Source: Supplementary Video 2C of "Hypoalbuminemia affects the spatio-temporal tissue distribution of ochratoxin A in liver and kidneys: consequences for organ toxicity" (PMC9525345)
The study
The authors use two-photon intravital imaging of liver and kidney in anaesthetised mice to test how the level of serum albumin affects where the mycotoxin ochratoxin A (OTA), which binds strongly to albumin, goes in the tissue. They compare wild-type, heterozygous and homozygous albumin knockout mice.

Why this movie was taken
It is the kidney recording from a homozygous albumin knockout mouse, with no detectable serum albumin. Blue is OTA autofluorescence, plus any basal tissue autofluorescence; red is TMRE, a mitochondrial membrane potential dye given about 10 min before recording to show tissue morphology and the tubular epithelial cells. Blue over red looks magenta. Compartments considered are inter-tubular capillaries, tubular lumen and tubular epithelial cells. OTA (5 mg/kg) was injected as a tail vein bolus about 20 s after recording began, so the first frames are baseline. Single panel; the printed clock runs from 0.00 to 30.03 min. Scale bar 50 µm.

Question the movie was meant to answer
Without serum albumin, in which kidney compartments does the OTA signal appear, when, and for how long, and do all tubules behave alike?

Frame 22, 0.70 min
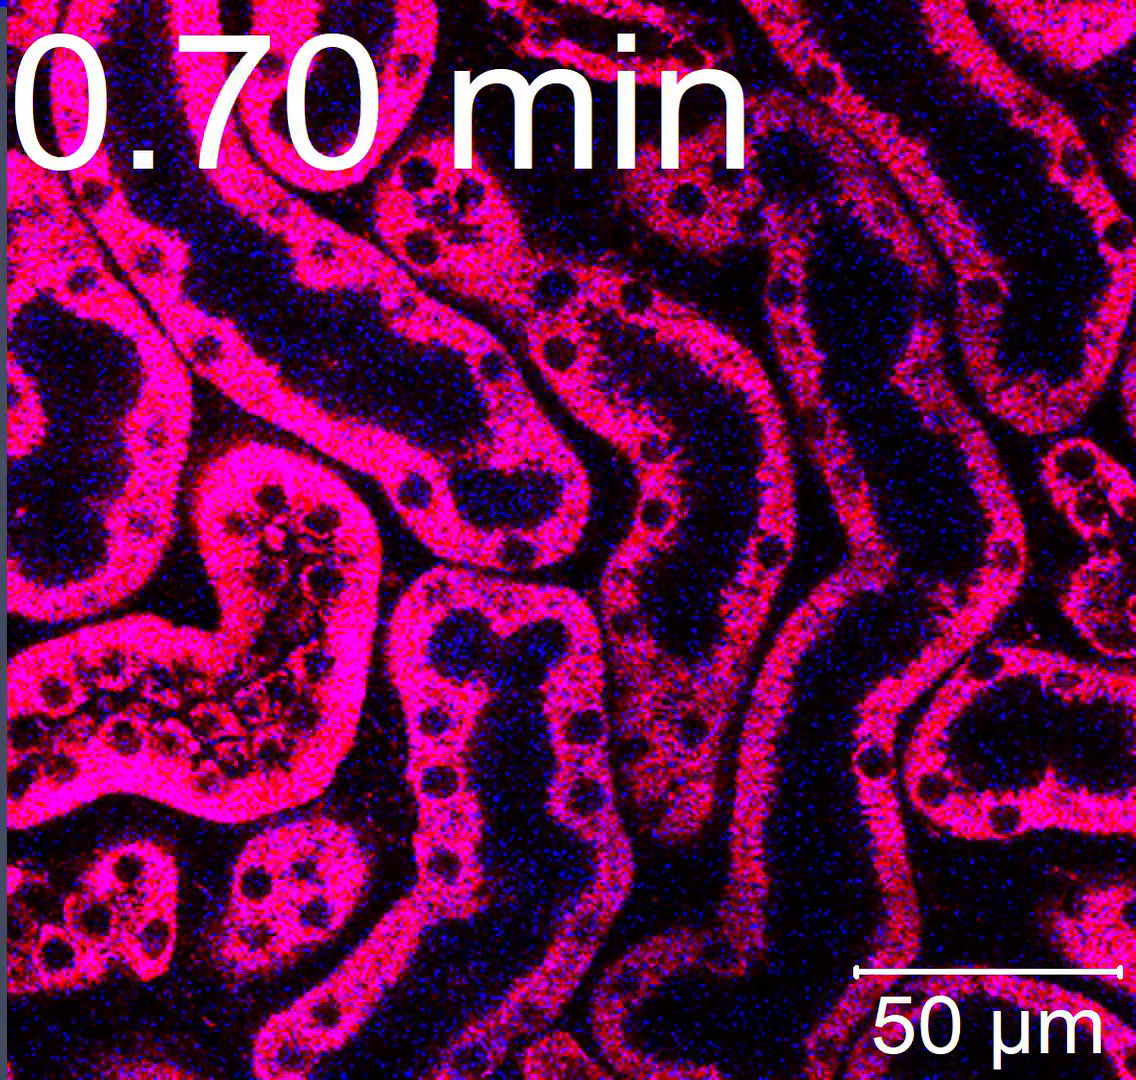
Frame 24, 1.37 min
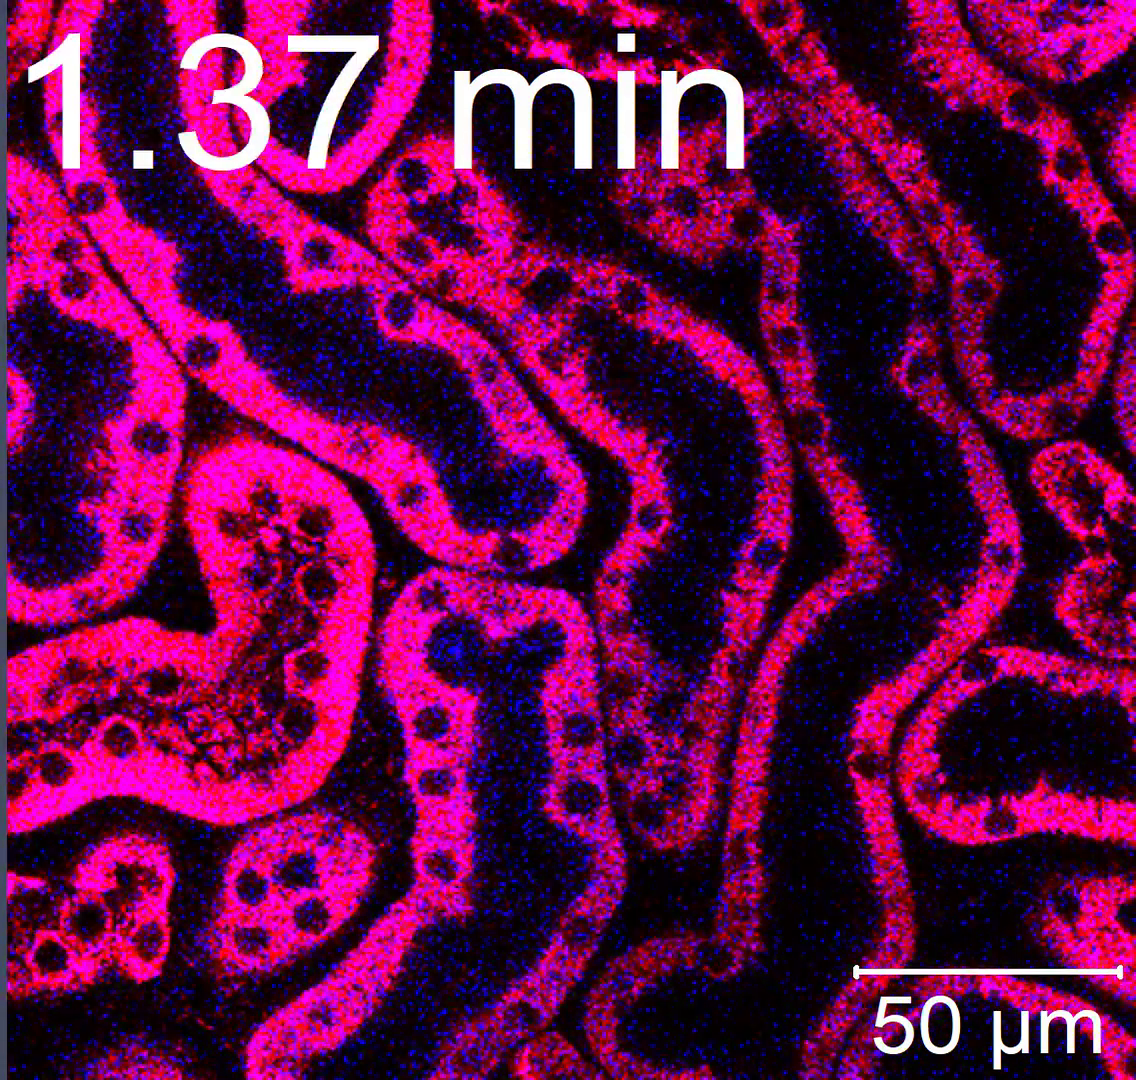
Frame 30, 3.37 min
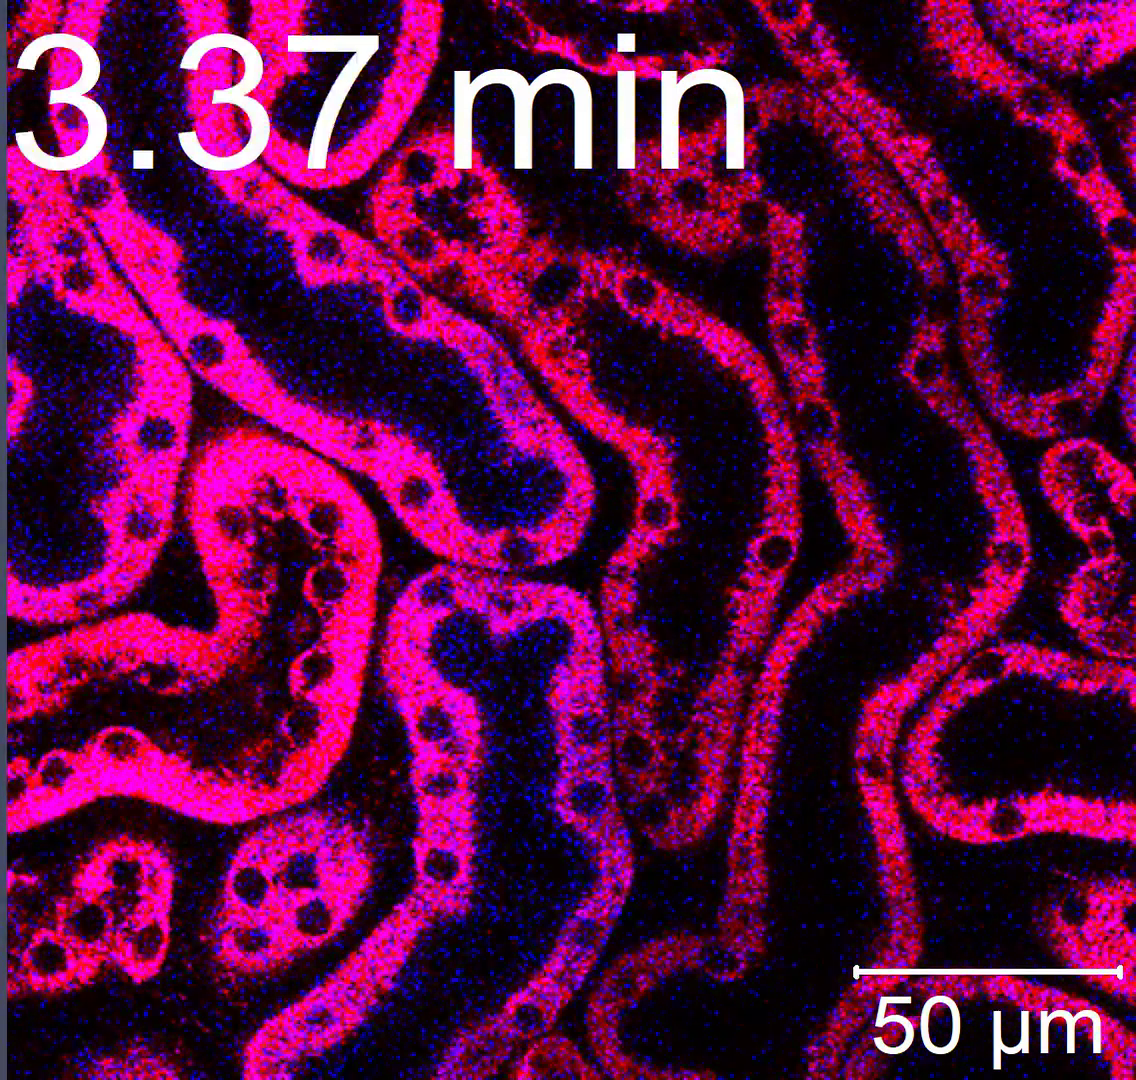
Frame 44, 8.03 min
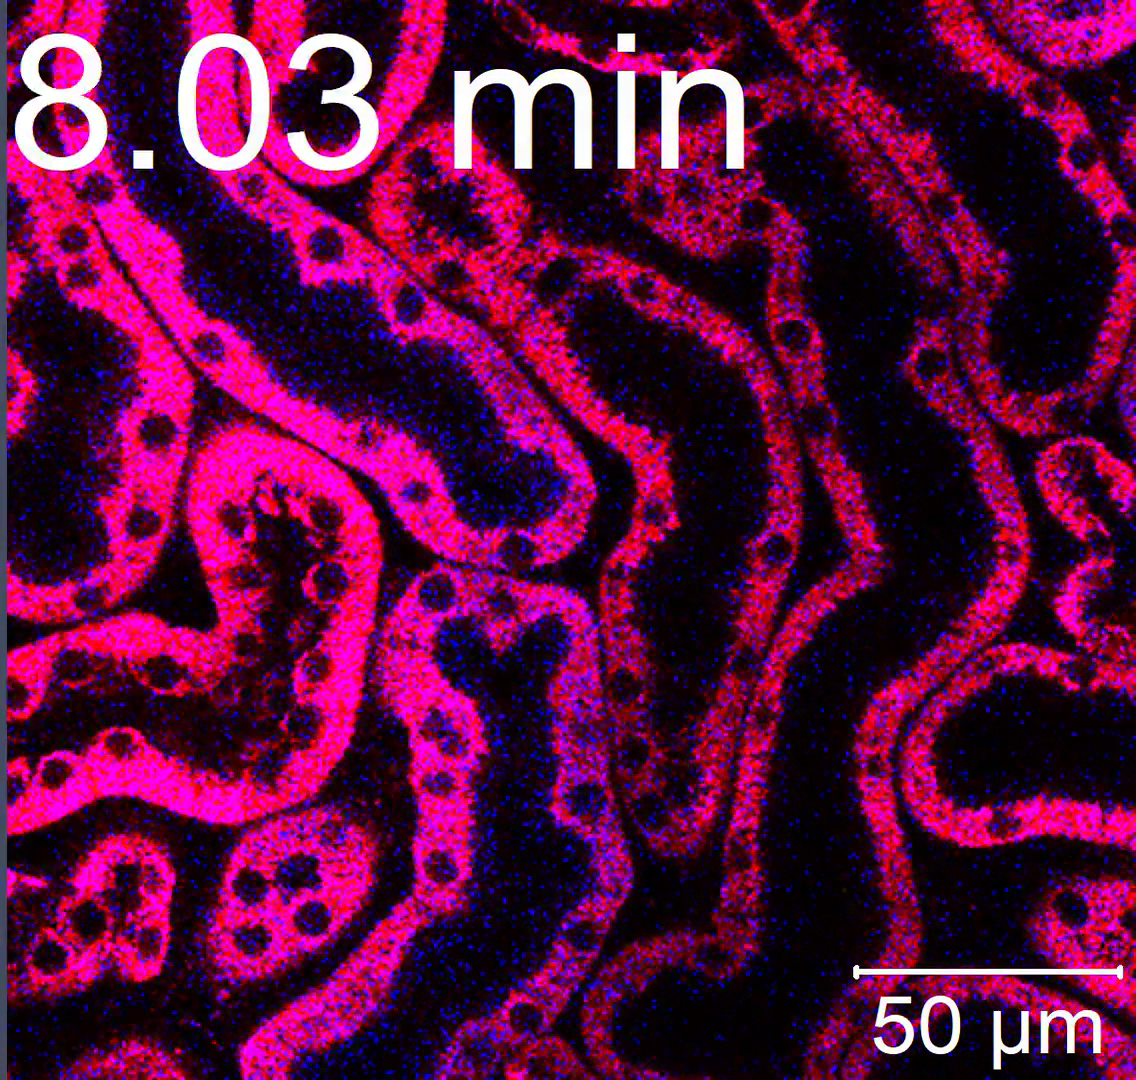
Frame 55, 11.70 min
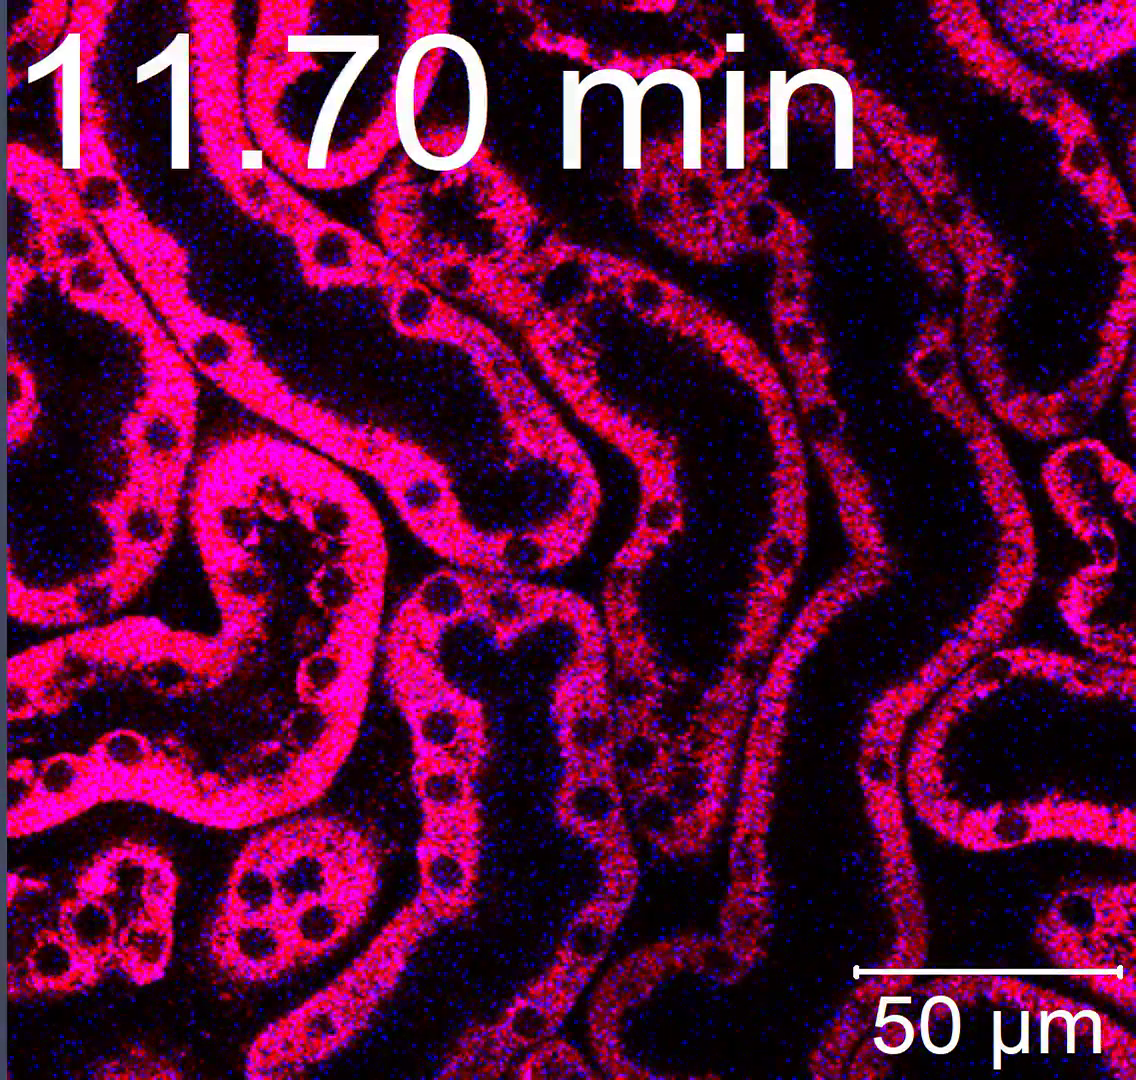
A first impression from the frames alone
Urinary OTA in the late-filling tubules outlasts its plasma input by many minutes. Seen: capillary OTA falls to about a seventh of its peak gain by 0.70 min, and the wide lumens are nearly clear by about 2 min. The late-filling lumens halve only at about 6-8 min and empty over 12-15 min. Established: flowing tubular fluid normally crosses a superficial segment in seconds to about a minute. Inference: one filtered pulse carried by brisk flow does not easily give a tail this long. The tail needs a local source or a slow sink, such as OTA cycling between cell and lumen, ongoing secretion, very slow flow, luminal binding, or mixing of urine from nephrons with different delays. Lumen and wall decline together, which fits a shared exchanging pool.

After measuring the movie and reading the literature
Toxin lingers in late-filling kidney tubules
In one recording from a mouse without blood albumin, a toxin's glow left early-filling kidney tubules in about 2-3 minutes but stayed about 10-14 minutes in the fluid space and walls of three late-filling ones; the paper already plots this, and why it stays is untested.

The tests that would settle the cause, an inert filtered tracer, a transport inhibitor and a segment marker, cannot be run on this movie. What follows separates what is seen from what is inferred.

Seen: without albumin, ochratoxin A gives early-filling tubules a brief pulse, near background by about 2-3 min in the wide and right-edge lumens and a little later at top right. In 3 of 3 late-filling lumens (long, forked, left-edge) blue signal stays, reaching background only at about 12-14 min; in 4 of 4 other lumens it is at or below the predicted leak by 3.7-5.4 min. The red channel has no matching shoulder. All profiles come from one mouse.

Several of the first reader's details fail. Capillary signal is 30% of its peak at 0.5-0.7 min, not a seventh, and a trace remains to 7 min. The lumen centre is biphasic: about 17 at 0.65 min, 10-12 at 2.3-4.5 min, then slowly down. Wall and lumen do not fall together at first: the wall rises while the centre drops, holds until about 7 min, and then both fade.

Bright walls also leak light. A blur model fitted on interstitium predicts about a third of the centre signal in two lumens at 3.7-5.4 min but 55% in the forked one, and 82% there at 8-10 min. At 3-5 µm from the wall it explains under half in 3 of 3. The tail is therefore mostly real near the wall, but free urine and brush border are not separated.

Inferred: a filtered pulse followed by exchange with, or release from, loaded cells. Wall plus pulse fits better than a dispersed pulse in 3 of 3, though leak inflates the wall term and the edge tubule gains little over wall alone. One middle tubule filled as late, lacked a lasting wall signal and cleared early. Saturable loss describes 3 of 3 walls better than linear loss, with one more parameter. Slow complex flow, blood-side input and brush-border signal remain open; flux direction is not shown.

Neither albumin-bearing movie shows a lumen tail (0 of 2).

The paper already plots the finding. Figure 3B gives the tubules B lumen a shoulder near 4 min and an end near 10 min, against 2-3 min for tubules A; 3C shows the long wall signal. Its blood curve trails to 12-13 min, so 'outlasts its plasma input' is too strong. OTA secretion, saturable uptake and reabsorption that delays excretion are known, and the same group saw a longer distal lumen before. What is left is only an untested hint of a secreted share.

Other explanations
1. Slow flow or dispersion, wall filling by reabsorption (about 20%). For: late lumens fill after the wide ones; the authors favour uptake from filtrate. Against: one-volume dispersion fits worse in 3 of 3; the middle tubule clears early. More complex flow, or mixed nephron delays, was not modelled and stays possible.
2. Continuing low plasma input (about 15% as main cause). For: capillary residue over 2-7 min; blood in Fig. 3B reaches zero only at 12-13 min. Against: wide lumens are near zero then, so filtered input is small; blood-side uptake cannot be excluded.
3. Optical leak or brush-border signal rather than free urine (about 15% as the whole cause; certain contributor). For: capillaries beside late tubules also tail, signal climbs towards the wall, and leak is 55-82% of the forked centre from 3.7 min. Against: 3-5 µm from the wall observed is about 2-4 times predicted in 3 of 3, and early lumens fall below prediction.
4. Movement, focus, bleaching or red spill (<5%): red has no shoulder and neighbours stay flat.

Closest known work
Nearest: PMC9525345 (source, opened), which plots the same tail; only its mechanism is left open.
PMC8166722 (opened): same group, wild-type mice, 10 mg/kg: proximal lumen half-life 0.4 min, distal lumen 2 min, distal cells peak 8.4 min. Same two-class pattern; differs in albumin and a shorter lumen tail.
PMC3153260 (opened), review: OAT secretion, saturable S2 uptake, micropuncture reabsorption that delays excretion. Same mechanism; no live time course without albumin.
PMC9755509 (opened): commentary, nothing on this.
PMC8210690 (not opened, abstract opening only): inert filtered dye for single-nephron flow, the missing control.

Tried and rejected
Single slow decay: centre is biphasic. Leak as whole cause: fails in 3 of 3 at 3-5 µm but nearly suffices for the forked centre late on. One-volume dispersion: poorer fit in 3 of 3. Nuclei as haze control: uninformative, they brighten by 17-24. Linear filling of walls: poor. Basal-before-apical order: not decisive. Tail in albumin-bearing movies: not found. Searches for live inhibitor tests of tubular OTA secretion: nothing closer.

